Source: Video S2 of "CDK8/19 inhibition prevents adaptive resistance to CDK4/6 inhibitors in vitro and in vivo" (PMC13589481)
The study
The authors treat human cancer cell lines, mainly the ER+ breast cancer line MCF-7, with palbociclib, an inhibitor of the cell-cycle kinases CDK4 and CDK6, alone or with an inhibitor of the transcriptional kinases CDK8/19, and follow how the cells respond over days to weeks.

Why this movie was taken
It follows individual MCF-7 cells and any clusters they form after plating at low density (about 100 cells per square cm). Left: vehicle control. Right: 500 nM palbociclib. The images are greyscale, apparently label-free transmitted light; no fluorescent marker is described. The caption says 2 weeks with an image every 12 h; the methods describe imaging every 6 h over 26 days, and the file has 74 frames, so the exact frame interval is unsure. No clock is printed. Scale bar 100 µm. The movie was identified from file order and the low-density two-panel layout.

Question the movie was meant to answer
How do MCF-7 cells plated at low density behave over time with and without palbociclib, in number, size, shape and division?

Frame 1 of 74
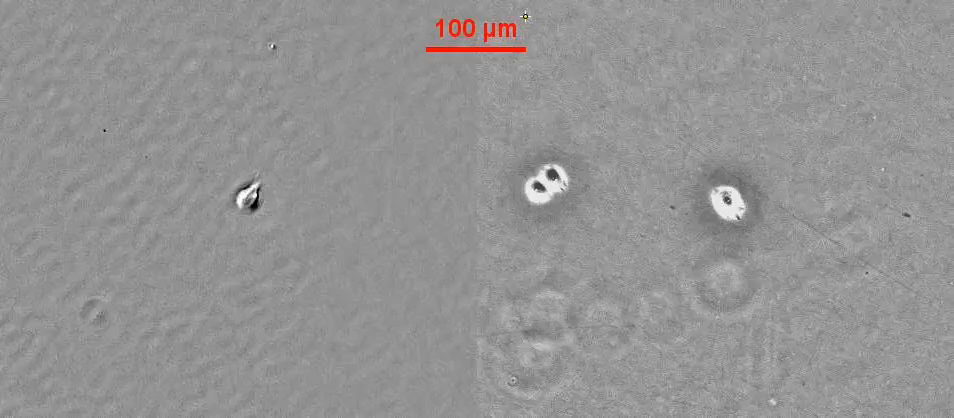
MCF-7 cells are luminal breast cancer cells that adhere to the dish, spread and divide, and their daughters normally stay joined by E-cadherin, so one founder can build a compact epithelial island. Oestrogen and growth-factor signalling raises cyclin D, which activates CDK4/6. These kinases start phosphorylating Rb, releasing E2F to switch on the S-phase genes. MCF-7 cells lack the natural CDK4/6 inhibitor p16 but retain Rb, so palbociclib should hold them in G1. It does not directly stop protein synthesis, so in other work arrested cells often keep growing and become large and flat. At this low density each lineage can be followed, to test whether the arrest is complete and lasting or whether some cells slip through and divide.

At the start, the founders are sparse and barely spread. The control has one clear cell, about 25 µm across, whose pointed end is probably an early protrusion. The palbociclib side has a touching pair and a single cell roughly 35–40 µm long, all compact and strongly refractile, as expected of thick, recently plated cells. The pair may be sisters or cells that settled together; one frame cannot tell. Focus and contrast differ between the panels, so their brightness is not evidence of a drug effect.

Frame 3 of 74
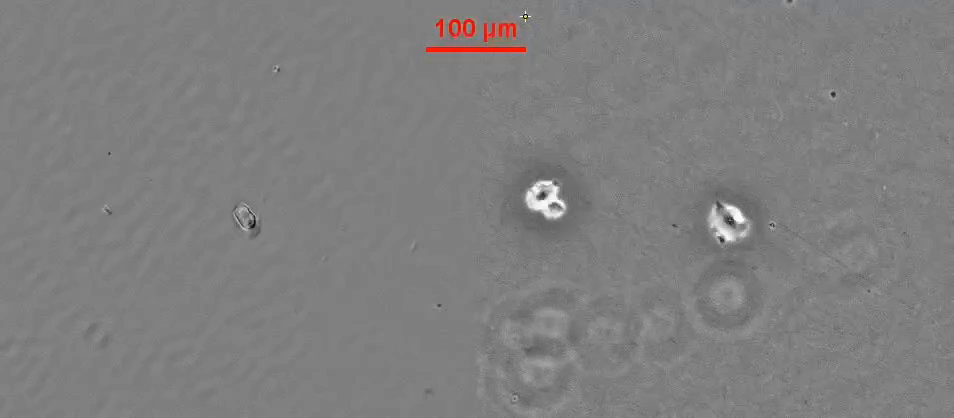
The founders are still settling, and no lineage has visibly divided. The second image repeats the first, so only one real interval, roughly 6–12 h, has passed. The control cell has withdrawn its pointed end into a smooth oval, so that protrusion was transient; it has moved only slightly and remains one cell. On the palbociclib side, the single cell's outline has become irregular, with small dark points at its edge, probably actin-driven protrusions probing for integrin attachments while the thick cell body stays rounded.

The treated pair remains joined but has pivoted, and one partner now looks smaller or less spread than the other. Staying together through this movement suggests a real adhesion, probably E-cadherin, though it does not show they are sisters.

The lack of division in both conditions says little about CDK4/6 yet: in other work MCF-7 cells take more than a day per cycle and often lag after plating, and cells already past the Rb checkpoint could still divide once in drug.

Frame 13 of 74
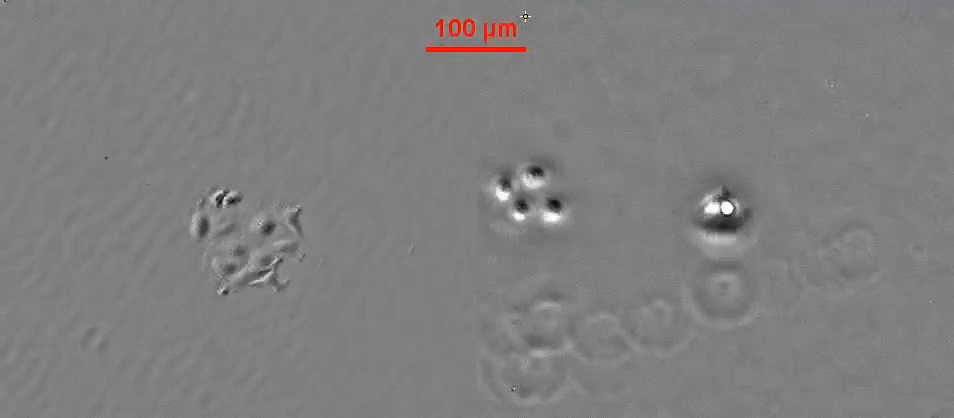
The control lineage is now cycling freely. The oval founder, still one body at frame 4, gives way to about three or four cells one frame later, splits into two loose groups that spread with pointed protrusions, then rejoins as a flat island of roughly ten cells about 110 µm across. A rounded cell shortly before the end was probably in mitosis. Two successive divisions could not fit into that single step even at 12 h, so the "single" founder was probably already more than one cell, or images are missing there.

Under palbociclib, the pair becomes four cells early, then stays at four while they move apart. This fits both cells having passed the Rb checkpoint before the drug acted, finishing one cycle, and their daughters stopping in G1. The other treated body shows no resolved division, but beneath its thick top it spreads a faint crescent, bringing it to about 65–75 µm across. That growth fits continued biosynthesis in arrest, or more than one cell. Its highly refractile sphere could be a rounded cell, a dying one or a vacuole, and blurred focus hides any internal borders.

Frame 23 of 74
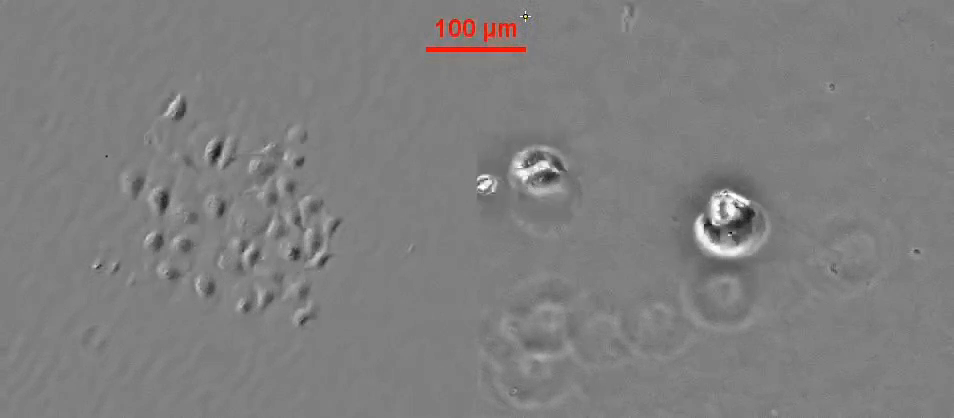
The control lineage keeps cycling, rising from roughly ten cells to about 35 over ten frames, more than one and a half doublings. Its island widens to about 200 µm while individual cells stay small, so growth is still being converted into division. A split between two groups fills in by frame 20. The cells now look loosely spaced, suggesting that motility is spreading the colony, although thin cytoplasm may still join them.

Under palbociclib, the pair's lineage loses cells and no division is resolved in it. One of the four daughters rounds into a bright, refractile body at frames 15–16 and is gone by frame 17, well inside the field, so it probably died or detached. A second drifts to the field edge, where it ends small and refractile, either rounding, dying or leaving view. The other two come together within a broad, thin margin; their bodies contract into a thick dome about 55 µm wide, but a faint margin still extends beyond it. Enlargement of this kind fits a G1 arrest with continued biosynthesis, as reported for MCF-7 in palbociclib (PMC10912267), probably supported by mTOR; contact or fusion could also contribute.

The isolated treated body reaches about 75 µm. A sharp border divides its bright top from its flatter base from frame 15, and it keeps changing shape, which weakens the earlier idea that it was dying and suggests a small cluster.

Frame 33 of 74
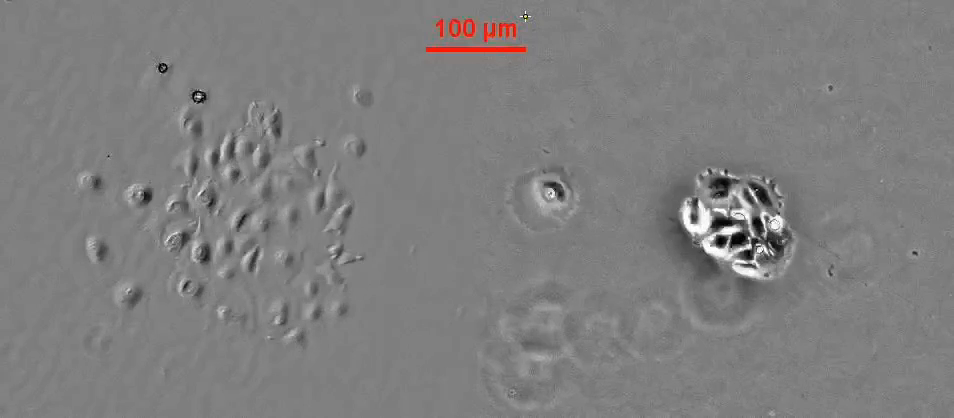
The palbociclib arrest is not uniform: one treated lineage is probably proliferating in drug. The isolated treated body resolves into several cells by frame 25 with little change in width, then reaches roughly ten or more compartments and about 115 µm by frame 33. The early boundaries may be existing cells becoming visible as a dome flattened, or a giant cell subdividing. The later, roughly twofold area gain with new compartments favours division, though spreading contributes. This corrects my single-enlarged-cell reading: it was more likely a cluster. Residual CDK4/6 activity or cyclin E–CDK2 could drive this escape. Its cells stay tightly packed, probably through E-cadherin.

The other treated lineage still looks arrested. One of its two cells alternates between a bright sphere and a flatter form, then is no longer distinct, leaving one nucleus-like centre in a thin margin about 65 µm wide. Detachment, death or merging could explain this.

The control colony adds cells more slowly, to around 50, and disperses further. Small, dense rounded bodies at its edge are probably dying cells, though some may be mitotic.

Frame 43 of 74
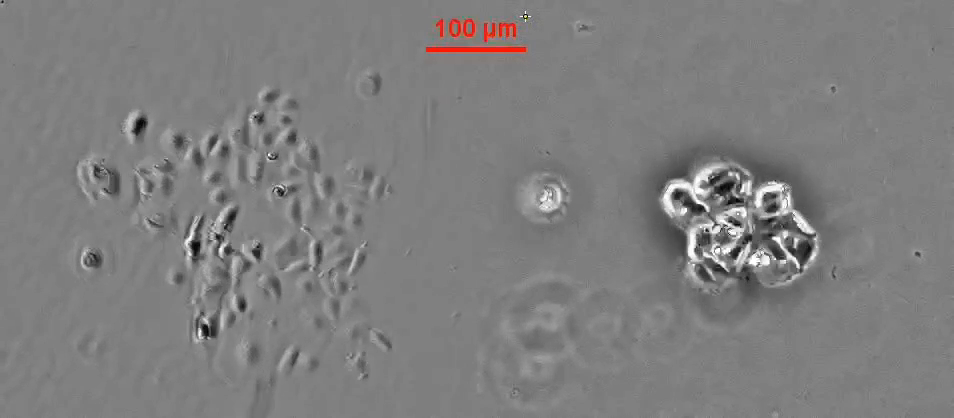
The treated multicellular cluster keeps growing as a cohesive mass, but its cells now pull into separate mounds. It widens from about 115 to 155 µm. The outline stays fairly smooth through frame 39; at frame 40 one edge briefly sends out a long knobbed process and smaller blebs, gone by frame 41, and by frame 43 rounded lobes bulge around the rim. Stronger cortical contraction and weaker junctions or substrate grip could cause this, and the blebs might mean a cell is dying or trying to leave. New divisions are plausible, but overlapping cells prevent a count, so the enlargement could also be cell growth with little division.

The solitary treated cell remains undivided and draws its thin margin in to a dome about 50 µm wide, consistent with lasting arrest but reduced spreading.

The control adds perhaps 15 cells, reaching about 65; adjacent pairs may be recent sisters. Flattened cells appear where the dense bodies were, so some were possibly mitotic, weakening my dying-cell reading.

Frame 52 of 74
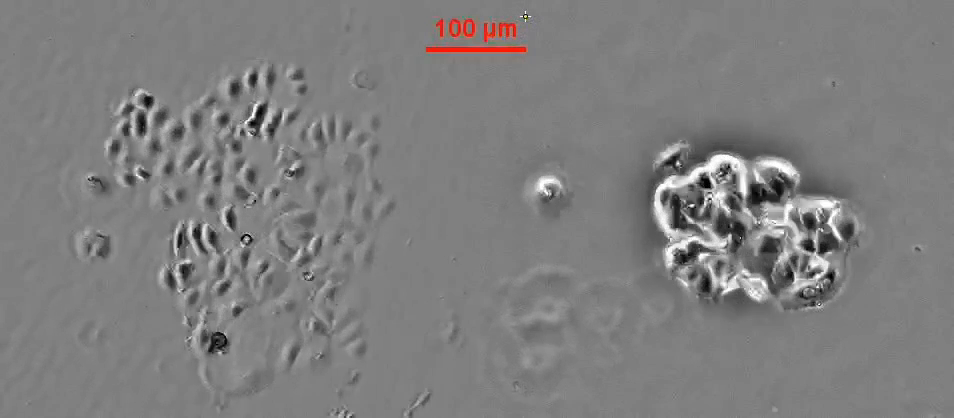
The treated cluster is still expanding in drug, and its break-up into mounds was reversible. The lobes draw back together by frames 47–49, and one side spreads a broad, thin margin onto the dish; clefts then reopen by frame 52. This weakens my suggestion of lasting junction loss. Shifting actomyosin tension between cells that remain joined, probably by E-cadherin, explains it better. The cluster widens from about 155 to 205 µm and now shows roughly 20 compartments. Some division is therefore likely, although flattening also reveals hidden cells and adds area. A round refractile body at the rim in frame 51 could be mitotic or dying; the rod and fragment outside the cluster cannot be assigned to it.

The solitary treated cell stays undivided and slightly more compact, so arrest and growth coexist at one dose.

The control reaches perhaps 90 cells, gaining a dense group at its edge. A very broad, thin cell-like area, roughly 75 µm wide, is outlined there from the start of this interval and persists throughout, suggesting that extreme flattening can occur without palbociclib.

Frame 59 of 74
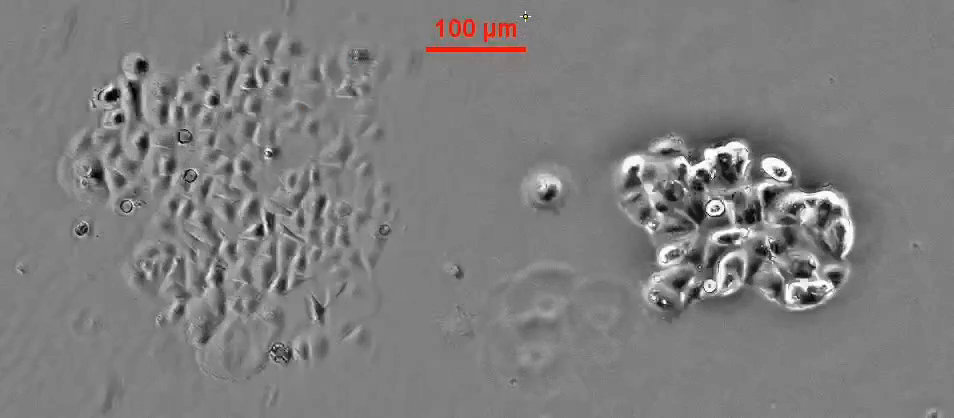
The escaping treated lineage is still growing in palbociclib, and the case for division is stronger. Its cluster widens from about 205 to 240 µm. When it briefly flattens at frame 55, the exposed borders reveal perhaps 30 cells. Round refractile bodies appear at different places, three of them in frame 59. None clearly persists between frames, as expected if mitosis is much shorter than the interval, though some could be dying cells. Blebs on a rim lobe at frame 55 are gone by frame 57, while the lobe survives. The cells then mound up and extend sideways, so contraction and spreading keep alternating. The outlying fragment I left unassigned comes to lie against the rim and is probably a cell of the cluster.

The solitary treated cell remains undivided, consistent with lasting arrest.

The control approaches 130 cells and fills its side notch. Scattered rounded cells there are probably mitotic, but one detached cell blebs, then stays a dense ball through frames 57–58, which favours death.

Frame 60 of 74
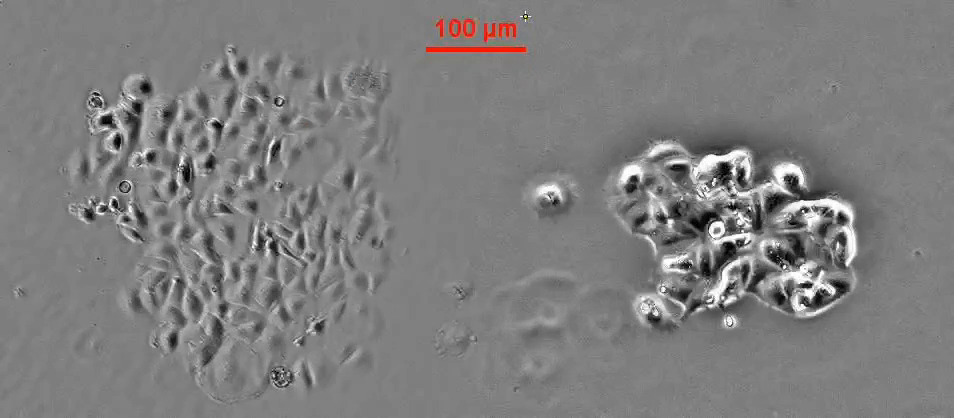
The treated cluster rearranges over this single interval with little net growth, staying about 240–245 µm wide. The oval refractile cell at its rim becomes a rounder lobe seated against its neighbours, so it was probably rounded up temporarily and is re-adhering. Another rim cell draws into a granular knob, and a small refractile body, about 12 µm across, now lies just outside. That could be an extruded cell or fragment, possibly the round body that has gone from nearby.

The central round body, or another in nearly the same place, is still there. If it is the same cell, rounding across a whole interval favours mitotic delay or death over normal division, so I should not count every round body as proliferation.

The solitary treated cell remains undivided and draws in its margin, consistent with continuing arrest.

In the control, several rounded cells leave their earlier positions and others appear, consistent with brief mitoses. A string of blebs at its edge suggests that a cell is fragmenting, while the granular ball near the large flat cell persists and is probably dying.

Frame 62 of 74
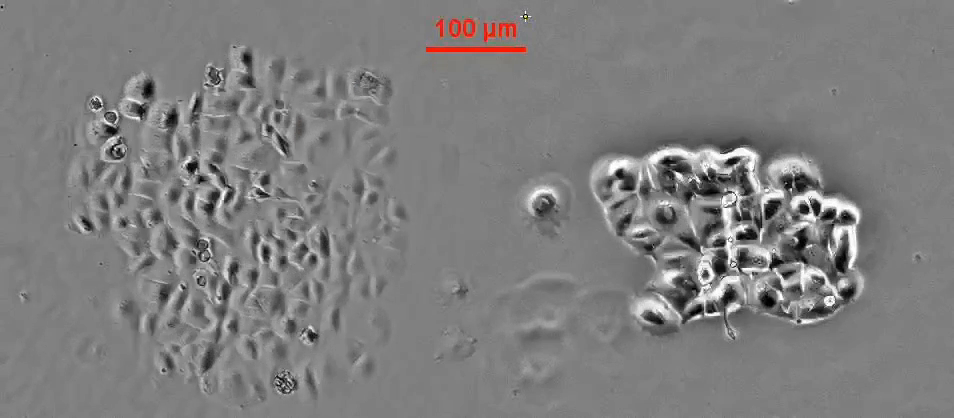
The treated cluster relaxes and spreads again, so its cells remain mechanically linked while they alternate between contracting and flattening. It widens from about 250 to nearly 270 µm. Several clefts close, exposing perhaps 35 compartments, though compression straightens some borders. Much of the added area could be spreading rather than division. The central round body is no longer distinct by frame 61, so it may have divided, re-spread or left. The granular rim knob has become a smooth lobe, so that cell has probably survived.

The small outlying body now sits at the tip of a thin process, about 35 µm long, joined to the rim. That weakens my extrusion reading; a protrusion or a tethered fragment fits better.

The solitary treated cell remains undivided, with one dark, nucleus-like centre, consistent with continuing arrest.

In the control, the blebs at the edge disappear, leaving open whether that cell recovered or detached. New rounded bodies inside the colony include a touching pair, possibly just-divided sisters, while the granular ball persists, which still favours death.

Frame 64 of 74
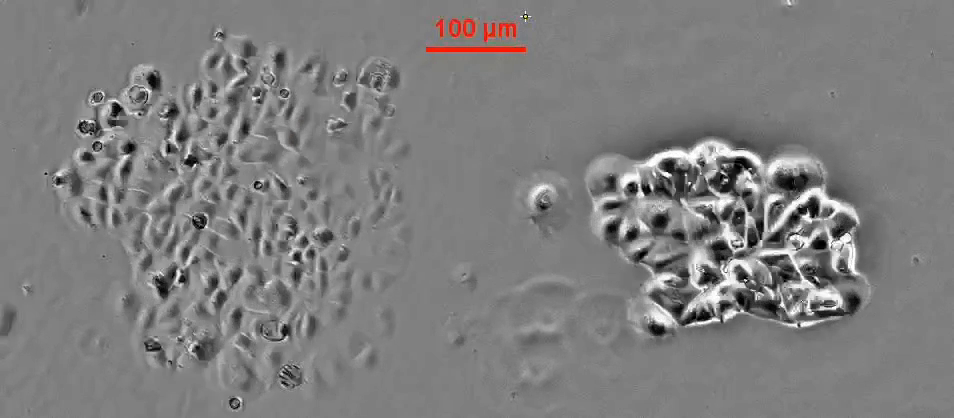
The treated cluster stays a cohesive sheet and reshapes mainly at its rim, widening only from about 270 to 280 µm. The thin process and its tip body are gone by frame 63 without an isolated cell left behind, so the process was probably retracted, or its fragment broke off and floated away. Two rim lobes become smooth, broad domes, the larger roughly 50 µm across, as expected if big cells round their free surfaces while staying joined to neighbours. The round body near the lower rim is also gone by frame 63, and new refractile bodies appear near the opposite rim by frame 64. Brief mitoses would fit, as would dying cells; no division is resolved.

The solitary treated cell remains undivided, still consistent with lasting arrest.

The control colony pushes outward at several edges. The touching round pair is no longer distinct by frame 64, while more rounded cells appear, mostly at the margin. Asynchronous mitosis probably accounts for some, but the granular ball still persists, favouring death there.

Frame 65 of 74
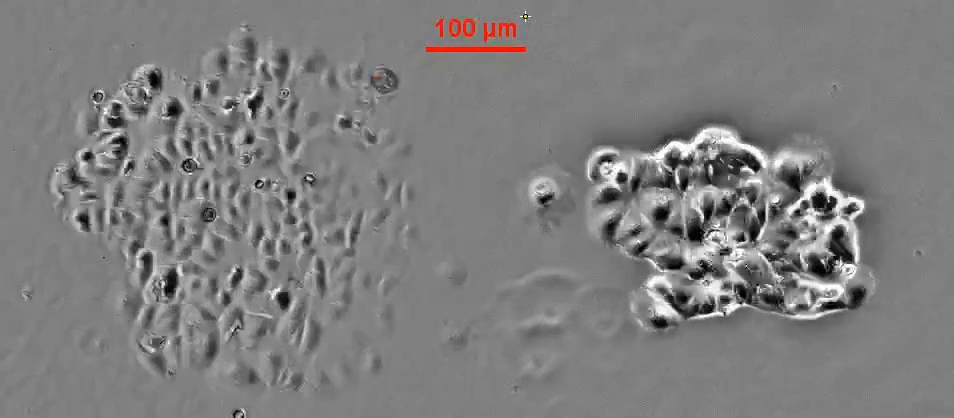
The treated cluster keeps its overall size, about 280 µm wide, while its rim cells redistribute tension, so this interval shows remodelling rather than clear growth. One of the two broad domes flattens into a fan-like lobe, probably by re-spreading. The other gives way to a smaller, ring-edged round body at the corner, which could be a cell rounding for mitosis, a contracting cell or a dying one. Between them and the far side, a smooth shoulder breaks into several small knobs, as local actomyosin contraction or blebbing would produce. The refractile bodies near that rim are reduced to about one, with no daughter pair resolved.

The solitary treated cell remains undivided, so its arrest still holds.

In the control, several marginal rounded cells disappear while others appear inside the colony, fitting asynchronous mitosis. The granular ball beside the large flat cell is gone from its place, probably detached after dying. At another margin, a different cell that had been spread and granular contracts into a dense ball about 27 µm across, which also favours death there, though one frame cannot show it.

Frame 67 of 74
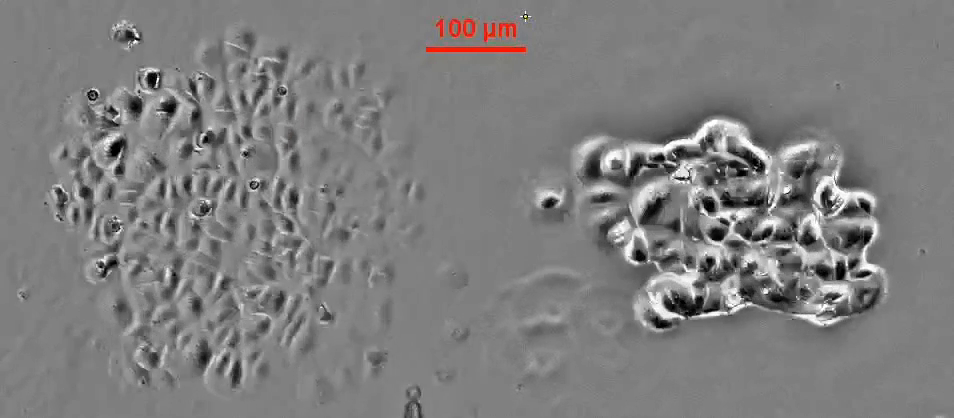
The treated cluster relaxes and spreads again, and its rim regains smooth contours, so the contraction seen last time was temporary. The cluster widens from about 285 to 310 µm. The shoulder of small knobs becomes broad lobes, which fits blebs being retracted and weakens death as their cause. At the opposite corner, the ring-edged body gives way to a broad dome with a refractile body inside; re-spreading fits, and no daughter pair is resolved. Interior clefts shift and refractile bodies turn over, but flattening could explain most of the added area.

The solitary treated cell loses much of its thin margin and becomes a compact body with one dark centre. It is still undivided, so arrest persists while adhesion probably weakens. The cluster's new lobe now nearly reaches it.

In the control, marginal rounded cells again change places. A thick cell leaves one edge by frame 66, and a blebbed body, probably the same cell, then lies free outside the colony, suggesting detachment and perhaps death. The newly compacted granular ball at another margin is gone by frame 66, and a dense ball off a third margin by frame 67, as dead or floating cells would be. Two touching dense bodies appear at the field edge on that side, so some loose cells may come from elsewhere.

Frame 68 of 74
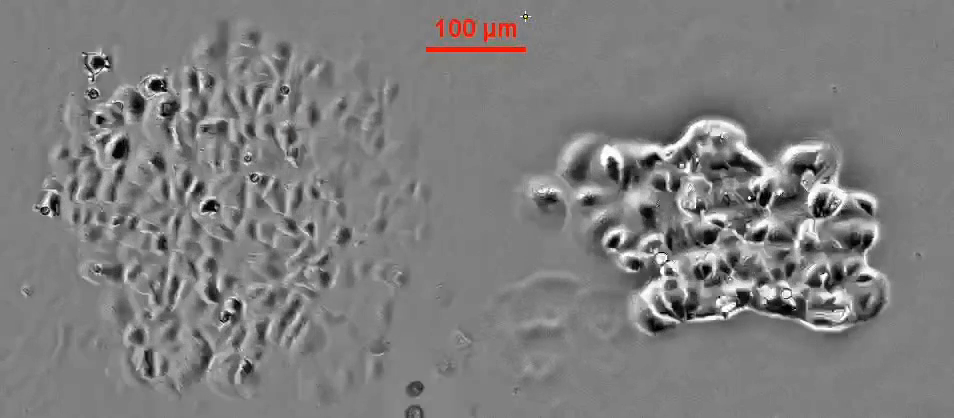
The solitary treated cell has re-spread, so its compaction in the last frame was temporary. This corrects my suggestion that its adhesion was weakening. Around one dark, nucleus-like centre it regains a thin margin about 50 µm wide, which now meets or nearly meets the advancing cluster. It remains undivided, consistent with continuing arrest; E-cadherin contacts could soon form between them.

The treated cluster pushes its lobes a little further toward this cell, widening from about 310 to 330 µm with most of its rim unchanged, so spreading explains the gain better than a burst of division. Small refractile spheres, about 12 µm across, appear at the side and near the lower rim. They look small for mitotic cells of this lineage, so vacuoles, blebs or dying fragments are more likely.

In the control, some rounded cells vanish while others appear, fitting continued asynchronous mitosis, but the one near the centre persists. The body outside the colony, probably the same one, shifts about 40 µm and is now knobbed, as a loosely attached, dying cell might be.

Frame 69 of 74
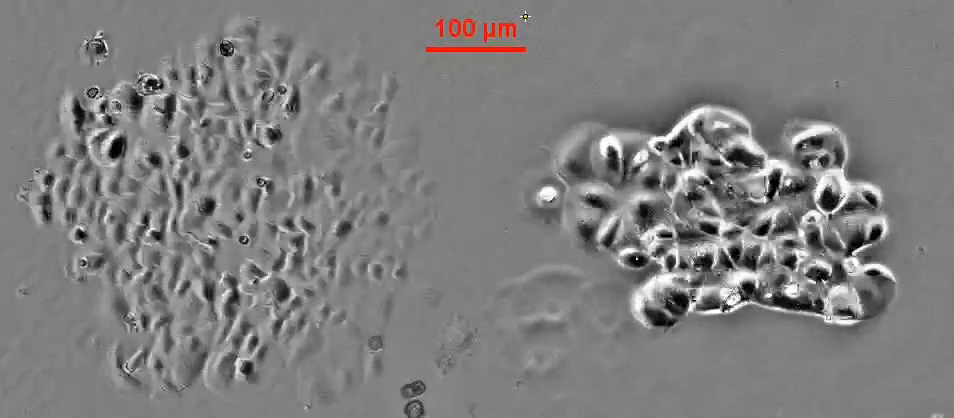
The solitary treated cell rounds up again. The dark-centred, spread form of the last frame gives way to a highly refractile body about 20 µm across, still at the cluster's edge with a faint surrounding margin. Its earlier returns to a flat shape favour reversible contraction, but mitotic rounding, which would end its arrest, or early death would look the same here. No daughters are resolved.

The treated cluster stays joined while its cells bulge more separately. It widens only from about 330 to 340 µm, a lower corner swells into a smooth dome about 55 µm wide, and deeper clefts mark out cells inside. Local contraction with continued adhesion explains this better than new division. The small refractile spheres at the side are gone, which fits transient blebs or vacuoles, or fragments floating off. Near the lower rim, one such body and a brighter clump stay close to their earlier places, which favours vacuoles or dying cells over brief mitoses there.

In the control, the rounded cell near the centre has flattened, so it probably survived, while others round elsewhere, consistent with asynchronous mitosis. The detached body stays outside, less knobbed and still not re-spread.

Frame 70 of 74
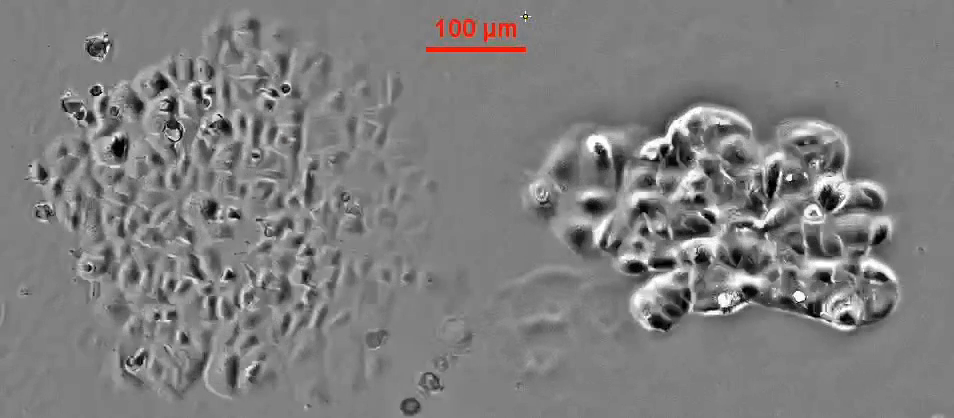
The solitary treated cell comes partly out of its rounded state without dividing. Its bright body gives way to a less refractile, granular one about 25 µm across, with one dark centre and no daughter pair. This weakens mitosis as the explanation, although the granular texture leaves early death possible. The cluster's nearest lobe has spread right up to it, so they now touch, but adhesion is not shown.

The treated cluster relaxes part of its contraction, and its main body reaches about 355 µm. An upper dome broadens from about 55 to 70 µm and joins its neighbours more smoothly. Both lower corner domes show more internal borders, so each is probably several cells; flattening could expose these borders without division. The two refractile bodies near the lower rim are still in place, again favouring vacuoles or dying cells over brief mitoses.

In the control, rounded cells turn over again at the upper margin, consistent with mitosis continuing alongside some death. The detached body stays dense and unspread. Loose bodies still lie beyond the opposite margin; some may be shed cells, but the largest two came in from the field edge and could belong to another colony.

